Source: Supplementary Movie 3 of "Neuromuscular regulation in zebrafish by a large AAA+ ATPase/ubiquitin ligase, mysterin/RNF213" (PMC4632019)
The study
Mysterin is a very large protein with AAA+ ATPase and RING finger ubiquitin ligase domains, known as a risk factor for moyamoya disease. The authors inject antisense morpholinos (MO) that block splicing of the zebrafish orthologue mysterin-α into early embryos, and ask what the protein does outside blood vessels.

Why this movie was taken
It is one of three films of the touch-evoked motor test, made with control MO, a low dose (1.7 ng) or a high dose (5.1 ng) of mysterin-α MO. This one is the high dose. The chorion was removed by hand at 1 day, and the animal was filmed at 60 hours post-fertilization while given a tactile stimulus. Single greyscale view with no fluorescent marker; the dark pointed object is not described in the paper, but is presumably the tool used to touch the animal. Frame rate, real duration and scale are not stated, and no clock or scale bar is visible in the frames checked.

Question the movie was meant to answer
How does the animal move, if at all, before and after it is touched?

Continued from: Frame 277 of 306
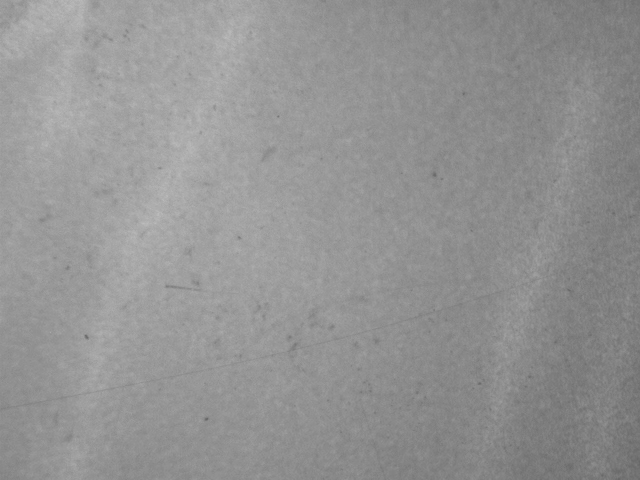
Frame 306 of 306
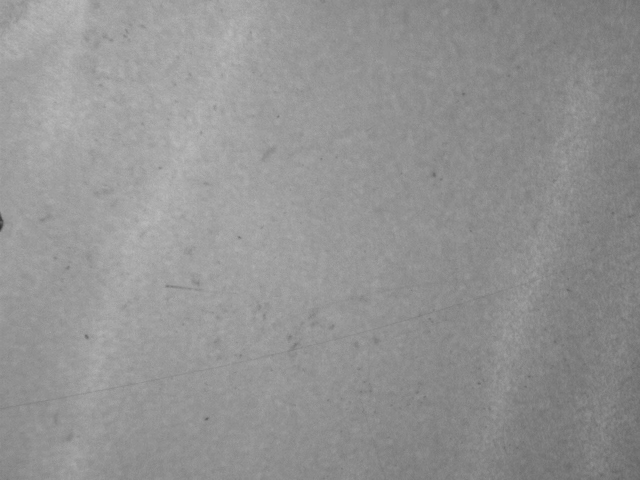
The embryo is out of view for most of this interval, so its motor output cannot be followed. From about frame 295 a small, dark, rounded edge appears at the border of the view, more than half a body length from where the tail left, and it barely shifts to the end. It may be the pigmented eye or another part of the head, which would mean the animal has turned or drifted back. The slow shift would then suggest that the swimming bout has slowed or stopped, as bouts normally do once spinal drive ends. But the fragment is too small to identify, the probe could be returning, and no trunk is visible to show bends.

What the movie supports is no clear active movement before touch, then an active bend within a few frames of the tail being displaced, followed by rhythmic bends and sustained alternating swimming. The touch-escape circuit and muscle thus retain substantial function at the high dose. The control larva in its own film goes much farther with each beat, so the deficit shown is in effective propulsion; this film cannot place it in nerve, muscle or body shape.

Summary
In zebrafish, touch excites skin sensory neurons, whose signals drive hindbrain and spinal circuits, motor neurons and segmented trunk muscle. This high-dose morphant rests on its side with a large yolk and thin trunk, without visible contraction in frames 1–6. During frames 8–12 the probe drags its tail, and the body pivots and flexes passively around the yolk. At frames 13–15 the tail slips free and bends away from the retreating probe, almost certainly by muscle contraction. A second bend peaks at frame 20, and from then on the trunk beats about once every five frames. Up to about frame 60 only right-side bends are conspicuous, while the animal rolls back-up and hardly advances. From about 64 the tail crosses to the left in each cycle, left strokes deepen and progress improves. Swimming continues through 99–199, with a front-to-rear lag of about one frame per beat, consistent with head-to-tail waves of contraction plus water drag. The beat slows slightly, falters with one slow cycle around 217–227, recovers to about six frames, and the tail leaves view after 266. The fragment seen from 295 cannot be identified.

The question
After touch the answer is clear: passive displacement (frames 8–12) gives way to active bends (14–21), then sustained alternating swimming over about three body lengths (99–238). High-dose mysterin-α knockdown therefore did not paralyse this animal or abolish its touch response. Before touch the evidence is thin: no active movement is seen in frames 1–6, but the probe already overlies the tail, so there is no undisturbed baseline. Compared with the control film, the main deficit is propulsion. The control larva reaches a full C-bend about three frames after its tail is moved and travels about 0.4 body length per beat; this animal reaches its first, shallower bend about six frames after displacement and travels only 0.1–0.15 body length per beat. The distance per beat does not depend on frame rate. If both films share a frame rate, the control also beats faster, about every 3.3 frames, and swims roughly four times faster in body lengths. The control film's caption, which has the larva out of view within 150 ms, suggests about 5 ms per frame and so a beat near 40 Hz here; this is an inference. Larvae at 3–5 days mostly beat at 20–40 Hz (PMC7029186), so the rhythm itself need not be abnormally slow. With one animal per dose, neither the size of the deficit nor its site in nerve or muscle is settled.

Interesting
First, the right-side bends of frames 14–60 already have the five-frame rhythm that later alternates clearly. The left strokes may have been hidden by the side-lying view, or left-side drive may have been recruited slowly. I favour a single rhythm from the start, but body roll keeps confidence low. High-speed filming of upright animals with paired motor-nerve recordings would test it.

Second, the animal beats regularly but gains little per beat. That points to poor thrust per stroke more than to loss of rhythm: weaker muscle, fewer recruited fibres, or a thin trunk pushing a large yolk, with the head yawing widely. The low distance per beat is measured; its cause is a guess. Stage-matched controls, muscle birefringence, isolated-muscle force measurements and morpholino-resistant mRNA rescue or mutants would help.

Third, the first recognizable bend comes around release (13–14), not during the pull (9–12). The control also bends at about the moment its tail leaves the probe, so the timing at release is not itself abnormal, although the interval from displacement is a few frames longer here. The two pulls were not matched. Calibrated water jets, compared with direct spinal or muscle stimulation, would separate sensory from motor delay.

